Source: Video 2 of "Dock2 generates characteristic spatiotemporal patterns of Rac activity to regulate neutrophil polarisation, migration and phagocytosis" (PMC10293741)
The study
The authors isolate neutrophils from the bone marrow of mice that express a Raichu-Rac FRET reporter of Rac GTPase activity, with or without particular Rac activators (the Rac-GEFs Dock2, Tiam1, or Prex1 and Vav1), and compare Rac activity with what the cells do.

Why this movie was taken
It shows the micropipette chemotaxis assay in a wild-type cell. A neutrophil attached to a glass coverslip at 37°C is given a point source of the chemoattractant fMLP (1 µM) from a microinjection needle placed about 20 µm to the west (left) of the cell. Half-way through, the needle is moved 90° to the south (bottom). The needle is not labelled in the frames. Single panel, live ratiometric TIRF-FRET of the basal cell surface: colour is the YFP/CFP ratio, with white/red for high Rac activity and blue for low. One frame every 2 s for 4 min (120 frames); needle west for about the first 60 frames, south afterwards. No clock or scale bar.

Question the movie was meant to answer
How do the cell's shape, position and distribution of Rac activity behave when the chemoattractant source is in each position?

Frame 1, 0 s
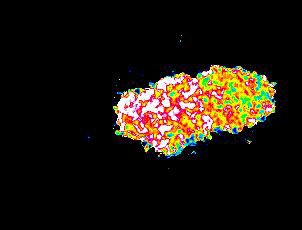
The neutrophil is already polarized toward the fMLP needle when filming opens: its basal membrane is stretched along the needle axis, and the Raichu-Rac ratio is highest in the half facing the source and more moderate in the far half, where about half the membrane still reads high and only about a tenth reads low. So the gradient is a matter of degree, not an active front and a silent rear. In neutrophils generally, fMLP binds Gi-coupled formyl peptide receptors spread over the surface, and Gβγ and PI3K signalling help recruit and activate Rac-GEFs. These load Rac with GTP, which drives branched actin assembly through the WAVE complex and Arp2/3 and so pushes out the leading edge, while RhoA and myosin contract the rear. In the reporter, GTP-bound Rac folds onto a PAK-derived binding domain, raising FRET, and TIRF restricts the readout to membrane at or near the glass.

High Rac activity is not confined to a rim here. It forms patches through much of the front half, possibly local signalling clusters, though pixel noise could exaggerate the graininess, and ratios at the thin cell border are least reliable. The waist between the halves may separate a spreading front from the trailing body, but one frame cannot show movement. The experiment asks whether this Rac asymmetry accompanies advance toward the needle, and whether the cell reorients Rac and its front when the source moves 90°.

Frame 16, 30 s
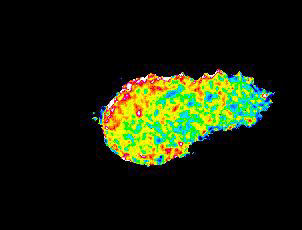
The neutrophil is turning a broad, ragged Rac-active half into a compact leading lamella that pushes toward the needle. Rac activity falls first: more than half of the interior high-Rac area is gone by 16 s and nearly all of it by 24 s, while a high-Rac band holds along the front and flanks until about 20 s, strongest on the flank away from the later needle position. The basal footprint first shrinks slightly, and the leading edge does not advance until about 20 s. It then moves toward the source and fans out sideways as a smooth arc, enlarging the footprint by about a fifth by 30 s. The rim's ratio declines meanwhile, most steeply at the source-facing tip. The tail narrows to a low-Rac point but its tip hardly moves, so the cell is spreading and lengthening at the front more than translocating.

Peak Rac activity thus does not coincide with fastest protrusion. Probably the early burst adapts, through GAP-mediated GTP hydrolysis, while the Rac that remains suffices to drive actin assembly; the low ratio at the very tip may partly reflect thin, fast-moving membrane. Tail tapering suggests myosin contraction or detachment. YFP bleaching could contribute to the overall fall, but would not readily explain the retained flank rim.

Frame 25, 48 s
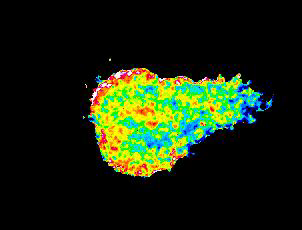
The neutrophil is broadening its front into a blunt, two-shouldered lamella, with Rac now active mainly where the edge pushes out. Until about 40 s the flank nearer the later needle position bulges sideways, accompanied by high-Rac patches just inside it, then stops. The opposite shoulder, which keeps the strongest Rac rim, advances toward the source throughout the interval, while the middle of the front pauses from about 32 to 40 s; from about 44 s that shoulder also pushes outward and quickens. By 48 s Rac activity has weakened along the middle of the front, leaving the two shoulders more distinct. Locally, then, Rac and protrusion match better here than they did across the whole cell.

The shoulders probably compete for limited Rac activators or membrane, letting the cell sample directions. The needle has not yet moved, so the sideways bulge cannot be steering toward its new position. Low Rac deepens at the tail, which frays and narrows while its tip stays nearly fixed, suggesting partial detachment with adhesions still holding; thin margins make those lowest ratios uncertain.

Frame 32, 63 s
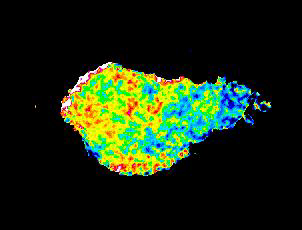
The neutrophil has settled the contest between its two shoulders: the one away from the later needle position becomes a single blunt leading tip and advances toward fMLP, while the other stalls. The winning edge surges from 50 to 56 s as small ragged projections, some reaching beyond the existing high-Rac band, then fills in and advances more slowly. The bright Rac rim becomes most continuous only at 61–63 s, so high Rac marks the advancing sector but does not track its speed; channel mismatch at a thin, moving edge could exaggerate this rim.

The stalled shoulder's source-facing margin drops to low Rac, although its side keeps active patches without bulging further. This fits local competition for Rac activators, perhaps aided by membrane tension.

Low Rac also spreads from the tail into the rear third. The tail body retracts slightly, leaving thin adherent remnants in place, so adhesions are probably yielding to myosin-driven contraction and front-driven pull. The needle should still be at its first position.

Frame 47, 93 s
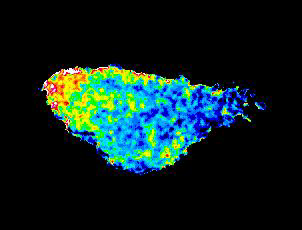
The neutrophil is concentrating Rac activity into one leading front, while its advance toward fMLP slows. The source-facing tip moves less and less after about 69 s and nearly pauses around 77 to 83 s. The corner away from the later needle position keeps advancing and overtakes it, so the front angles toward that side, and from 83 to 93 s the membrane behind it on that flank fills forward. The broad high-Rac rim thins after about 77 s, leaving a high-Rac zone that reaches back from the tip. The cell body loses Rac activity gradually at first, then steeply after about 80 s, so low Rac now extends from the tail to just behind the front.

The stalled shoulder remains as a bulge but loses most of its active patches, and a low-Rac notch separates it from the front. This strengthens the competition idea: the winner probably retains Rac-GEFs and actin regulators while GAPs switch Rac off elsewhere. Bleaching alone would not spare the tip.

The tail body draws in less than the front advances and leaves remnants on the glass, so the cell still lengthens, but its footprint no longer grows: new membrane contact at the front is now balanced by loss elsewhere. The source should not have moved yet, so this is not reorientation.

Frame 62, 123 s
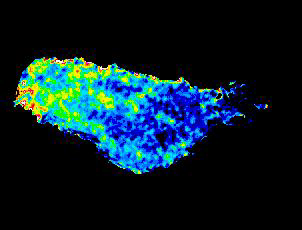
The neutrophil makes a renewed drive toward the first fMLP position, its fastest sustained advance since about 60 s, and active Rac moves around its front as the edge follows. The source-facing tip gains about a fifth of the cell's starting length from 93 to 117 s, and the footprint grows by about an eighth. At 93–97 s Rac peaks at the corner away from the later needle position. That flank swells outward until about 109–113 s, then partly draws back. From 109 s the strongest Rac lies at the source-facing tip, which sends out small ragged projections and advances until about 117 s, then holds. By 113–123 s high Rac occupies mainly the tip and its side toward the later needle position, while the interior lamella loses activity. The corner away from that side looks straight-cut from about 119 s, so the image mask may hide part of it.

The Rac shift begins before the nominal move near 120 s, so it is probably self-correction of an off-axis front. In neutrophil-like cells, local negative feedback on Rac at the leading edge helps fronts change direction (PMC10553818); membrane tension could also limit the older sector. The stalled shoulder stays in place with low Rac, so no turn toward the new position is visible yet.

The tail body thins and pulls in, leaving adherent strands, so rear release is progressing but still lags behind the front.

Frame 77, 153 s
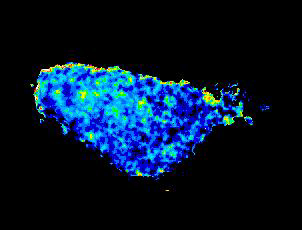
The neutrophil is dismantling its old front, as expected if the fMLP needle has now moved. The tip retracts fastest from 123 to 137 s, then slows, leaving small remnants outside the edge. Retraction starts while Rac is still high just behind the tip; most of the front's interior activity fades only after 137 s. So high Rac does not by itself sustain protrusion: probably falling receptor input weakens actin assembly, or contraction pulls the edge in, before GAPs finish switching Rac off. A thin active rim persists along the old front and the flank away from the new source, though ratios there are least reliable.

As the interior fades, the front-to-rear Rac difference flattens. The notch on the flank facing the new position fills modestly, and a Rac patch appears inside the stalled shoulder at 143–149 s, then weakens. These may be early steps of reorientation, but the shoulder barely advances and no new leading edge has formed. The tail stays tethered, with small Rac-high spots at its frayed base by 153 s.

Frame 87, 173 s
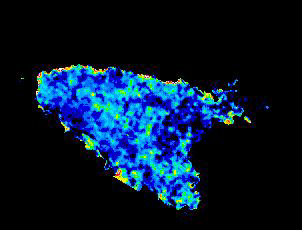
The neutrophil is now building a new front toward the second fMLP position, beginning about 35 s after the nominal needle move, by reviving its stalled shoulder. Small Rac-active spots line the shoulder's edge as it starts to bulge at 155–157 s, and by 159–163 s Rac patches sit at both corners. The corner nearer the old front then builds the strongest patch, while the other side widens steadily toward the tail with only moderate, patchy Rac. Between 171 and 173 s a whole lobe toward the new source appears within one 2 s interval, angled toward the tail side.

The shoulder's source-facing edge is straight-cut just before this, and so is the border of the brighter corner, so the image mask has probably been hiding part of the growing front. The lobe may therefore have extended earlier and more gradually than it appears, or membrane held above the glass may have touched down into the TIRF field. Whether the brighter corner was really held back cannot be judged. What is secure is that Rac returns to this shoulder as it extends, probably because receptor input restarts Rac-GEF and actin feedback here.

Moderate Rac activity now links the mid-body with the lobe. The old front has nearly stopped retracting and keeps its thin active rim, and the tail stays tethered, so the cell is branching rather than turning as a whole.

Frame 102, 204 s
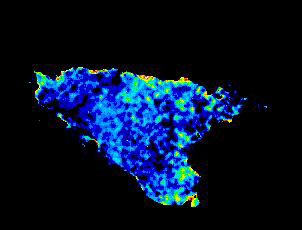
The neutrophil is raising Rac activity in its new front without visibly widening it. Rac climbs through the lobe from about 177 s and peaks near its tail-side corner at 190–194 s, yet the lobe's tail-side edge stays in place throughout. Rac in that corner then falls back by about 200 s. High activity alone does not drive advance there; limited membrane slack or tail adhesions probably hold the cell, and in other work rising membrane tension limits actin assembly in neutrophils (PMC4900667). Advance of the tip itself cannot be judged, because its source-facing and old-front borders keep the same straight-cut line and are probably clipped by the image mask.

The brighter corner noted earlier loses its patch by 204 s and draws back with the neighbouring old flank, leaving adherent remnants, so it was not the future front. The old tip dims inside and frays, keeping a thin active rim.

The formerly low-Rac rear third gains Rac patches that peak at about 192 s, with the lobe, and fade again by 204 s, while the flank between lobe and tail bulges only slightly. The old front's interior now reads lower than the rear, so the original polarity has reversed weakly, chiefly because the old front lost Rac. The shared rise and fall may be a brief burst of signalling in the half of the cell away from the old front. The tail remains tethered.

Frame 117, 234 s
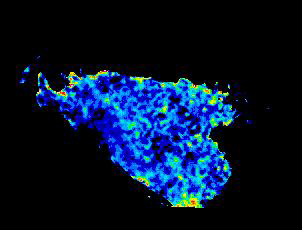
The neutrophil is committing to a new front toward the second source, widening the lobe before renewing its tip. Until 216 s Rac activity is concentrated along the lobe's tail-side flank. That flank starts to swell next to the tail at about 208 s, and the bulge then travels down toward the tip: the flank's upper part moves out most from 212 to 224 s, and the part nearest the tip from 226 s to the end of the interval. The strong patches disperse meanwhile and are nearly gone by 224 s. Here high Rac precedes protrusion by several seconds, probably because actin assembly takes time to overcome membrane load, and the travelling bulge suggests protrusion spreading sideways along the edge.

The tip draws back from 214 to 218 s. It reappears further out at 226–228 s, together with a strong Rac cap. Its edge is then straight-cut and may be clipped by the image mask, so neither the speed nor the extent of this advance is reliable.

The old front erodes inward, leaving horns and remnants with a thin active rim, and its low-Rac flank pulls in after 224 s. Frayed tail strands shorten or vanish, suggesting adhesions are yielding. Contraction probably frees membrane for the new front, since the total footprint hardly changes, though the old front and tail still persist, so the turn is incomplete.

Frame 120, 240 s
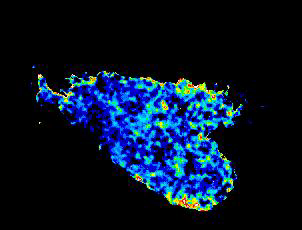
The neutrophil ends the movie strengthening its new front toward the second source, still without completing the turn. Active Rac intensifies in the tip cap and spreads sideways along it, and the lobe keeps widening toward the tail side. The tip reaches slightly further toward the source at 238 s, but its edge is straight-cut until 236 s and rounded afterwards, so the pause before that may be only the image mask. Rac and protrusion broadly coincide here, probably because receptor input and actin feedback now favour the same sector, although the ratio grows grainier across the cell.

The old front's interior dims further and most of its detached remnants disappear, but its horns and thin active rim persist. Rac also rises along the flank near the former tail, whose base stays spread with a small projection. Leftover adhesions or competing Rac activity may therefore slow rear release.

Overall, the cell spread and elongated toward the first source, then dismantled that front and grew another from an existing shoulder. Rac broadly marked each new front, but its peaks variously led, accompanied or followed edge movement.

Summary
Neutrophils sense fMLP through Gi-coupled receptors. In other work, their signals activate Rac through Rac-GEFs, driving branched actin at the front, while RhoA and myosin contract the rear. This cell starts polarized, with Rac most active in the half facing the first source and more moderate behind. Most of the interior burst fades by 24 s. From about 20 s the front fans out, then divides into two shoulders (48 s). By 63 s one leads, carrying a Rac-active rim. Its advance slows around 77–83 s, resumes from about 89 s and ends near 117 s, while Rac falls in the rear. The tail frays but stays tethered, so the cell elongates and its footprint grows by about 60%.

From about 123 s, near the nominal needle move, the old front retracts, and its interior loses Rac activity mostly after 137 s. The stalled shoulder revives at 155–163 s, and a lobe toward the second source is present by 173 s. Its Rac peaks at 190–194 s while its tail-side edge stays still. That flank then widens from about 208 s, and a Rac cap forms at the tip from 228 s. Old front and tail persist.

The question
With the source at its first position, the neutrophil extends toward it and keeps Rac most active in the facing front (0, 63 and 123 s). Its centre moves about 0.4 starting cell lengths that way, though the tail hardly follows. After the source moves, the cell withdraws that front, and the front-to-rear Rac difference vanishes by about 160 s and weakly reverses. It extends a lobe toward the new source (173–204 s), eventually with a Rac cap (240 s), and its centre shifts back from the first source and slightly toward the second. Shape, position and Rac thus broadly follow the source, but the turn is unfinished.

The movie answers the question partly: clearly for the change of direction, less so for the second Rac gradient, which is weak and patchy. The new lobe's edges are repeatedly straight-cut, probably by the image mask, so its speed and extent are uncertain. The needle is unseen, there is no unstimulated period, and the reading falls throughout, as it also does over 10 min in the study's needle-free adhesion movie; bleaching may contribute.

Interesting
The new front grows from a shoulder that had stalled with low Rac (123, 173 s). Retained adhesions, actin or receptor signalling could prime it, or it may simply be the membrane nearest the new source. In neutrophil-like cells, myosin makes the rear refractory to receptor input (PMC8595366), which could favour a side shoulder over the tail. The origin is clear, priming uncertain. Moving the needle toward or away from such shoulders in many cells, with actin and PIP3 reporters, would test this.

Rac and edge movement uncouple: the old tip retracts while Rac behind it is still high (123–137 s), and the lobe's tail-side edge holds while Rac there peaks (190–194 s), swelling only from about 208 s. Membrane tension, which limits actin assembly in neutrophils (PMC4900667), or WAVE availability may gate Rac output. I am moderately sure; unmasked edge-velocity cross-correlation with WAVE imaging and tension manipulation would test it.

Rac rises in the former rear together with the lobe, peaking near 192 s and falling by 204 s, then climbs slowly to 240 s while the tail remains tethered. Rear inhibition may relax in bursts before adhesions release. I am fairly unsure, because the changes are small and the later ratio is grainy. RhoA and myosin reporters, adhesion imaging and a Rac-insensitive FRET control would help.

